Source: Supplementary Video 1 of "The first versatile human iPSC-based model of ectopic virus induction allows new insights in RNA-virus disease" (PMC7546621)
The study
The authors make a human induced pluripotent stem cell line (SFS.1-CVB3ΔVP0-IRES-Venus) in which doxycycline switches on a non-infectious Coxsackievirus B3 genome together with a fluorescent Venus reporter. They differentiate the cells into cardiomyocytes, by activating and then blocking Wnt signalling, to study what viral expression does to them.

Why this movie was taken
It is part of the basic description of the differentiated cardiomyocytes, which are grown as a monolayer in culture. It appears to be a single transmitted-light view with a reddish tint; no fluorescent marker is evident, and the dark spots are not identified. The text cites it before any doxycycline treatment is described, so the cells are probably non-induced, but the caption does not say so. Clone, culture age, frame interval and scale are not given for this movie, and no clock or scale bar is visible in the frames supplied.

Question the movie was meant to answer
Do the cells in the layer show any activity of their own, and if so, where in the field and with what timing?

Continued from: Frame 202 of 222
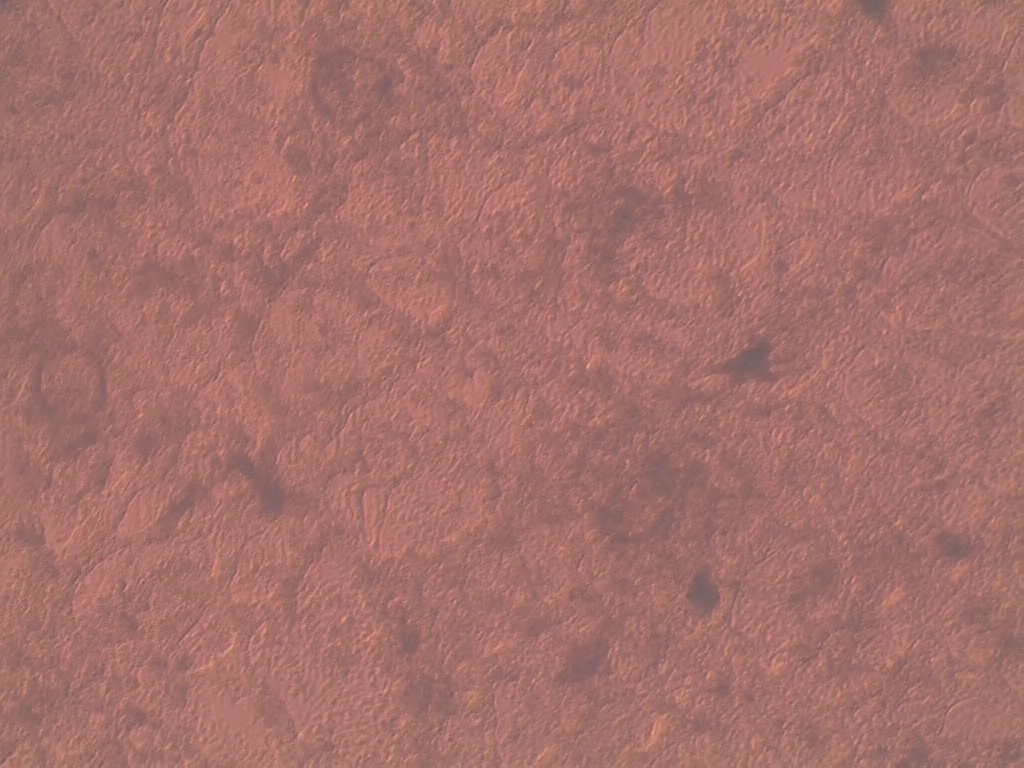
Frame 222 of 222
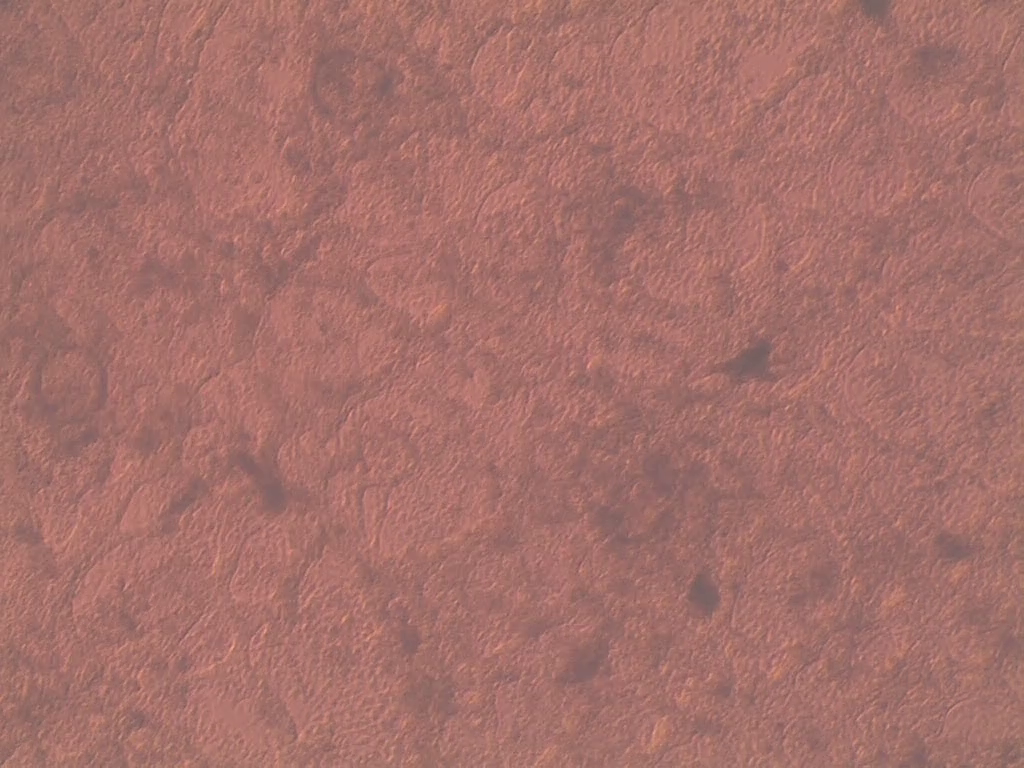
The cardiomyocyte sheet makes one more spontaneous beat and ends with its two sides in different states. On the outer side the margin moves at about frame 216, the triangular body at 218 and the lower and edge bodies at 219, and by frame 222 the triangular and lower bodies have slid back inward, so those cells have relaxed. The elongated body near the ring, which made its stroke at 211 to 212, is again displaced almost fully in the last frame, so cells on that side are contracting as the film stops.

The ring cells keep their outline at first, soften around frames 217 to 219 and are clear again by 222, in step with the pull on the elongated body. The earlier arrival on the ring side persists, while the outer side keeps its pace of just under eleven frames.

So the layer is active on its own, as an ordered wave of contraction repeated each beat, probably conducted through gap junctions. The film cannot show what starts it, or how far some cells are only pulled. If these cells are uninduced, this beat and its conduction pattern are the baseline for judging viral effects.

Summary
The layer behaves as a spontaneously beating cardiomyocyte sheet, and each beat crosses it as a wave. In other iPSC cardiomyocytes, pacemaker depolarisation triggers calcium release, myosin shortens the cells, calcium reuptake and elastic recoil reset them, and gap junctions spread the beat. This movie shows only the resulting movement.

Twenty-one beats follow one another at 10.65 frames each, varying by about 0.2 frame on the compact-body side. Movement starts at the margin beyond the compact bodies, reaches the triangular body about two frames later, the edge and lower compact bodies at about three, the elongated body at nearly seven and the ring at six to eight. Local shortening, a few per cent of tissue area, follows the same order along two arms, one past the edge body and one past the lower compact body. The ring side and the compact-body side are therefore close to opposite phases, and neither the outward nor the inward position is "contraction" for the whole sheet. Frames 1 and 161, about 15 cycles apart, look nearly identical, so the cells reset without visible detachment or lasting strain.

The pattern is not perfectly fixed. From about frame 184 the wave reaches the ring side about half a frame to one frame earlier, while the outer side keeps its timing.

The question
The movie answers most of it. The cells show intrinsic, rhythmic activity through all 222 frames, with no stimulus evident. About 95% of the field moves by more than a pixel from its mean position. The timing is one shared period with ordered delays: the outer margin leads, the ring side follows most of a cycle later, and the tissue toward the corner below the ring contracts last.

The origin is not in view; the wave probably enters from, or beyond, the leading margin. Three limits remain. Movement is not excitation: in other iPSC-cardiomyocyte sheets, contraction did not always begin in the order of electrical activation [PMC7511828]. Some cells may only be pulled. Without a frame interval or scale, neither rate nor conduction speed can be given, and a recording slower than the beat could misstate the order. Induction status is also unstated.

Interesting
1. Crossing this one field takes about seven tenths of a beat, so conduction is slow relative to the rhythm. Stem-cell cardiomyocyte layers elsewhere conduct at about 35 to 120 mm/s [PMC5339708], so a millimetre-sized field would be crossed quickly. Weak coupling, non-cardiac cells or a winding route are possible reasons. I am confident of the delay in frames and unsure of the cause. A known scale and frame rate, with voltage imaging and connexin-43 staining, would test it.

2. The very even rhythm could come from one pacemaker outside the view or from a re-entrant wave. In neonatal rat layers, re-entry had a highly stable period with slow zones along its path [PMC4452796], and broken connections between iPSC cardiomyocytes can allow the one-way block it needs [PMC7210299]. Here neighbouring tissue near the middle of the field is several frames out of step across a narrow line, which would fit such a block. I have low to moderate confidence. Wide-field voltage or calcium mapping would show whether the wave circles back.

3. The ring side came about a frame early in the last few beats while the outer side did not. I am fairly sure of the shift, because several separate patches show it, and unsure why. Recovery of a slow zone or a change of route is a guess; longer recordings would show whether conduction there fluctuates. If it does, viral effects should be judged on conduction pattern as well as on beat rate.

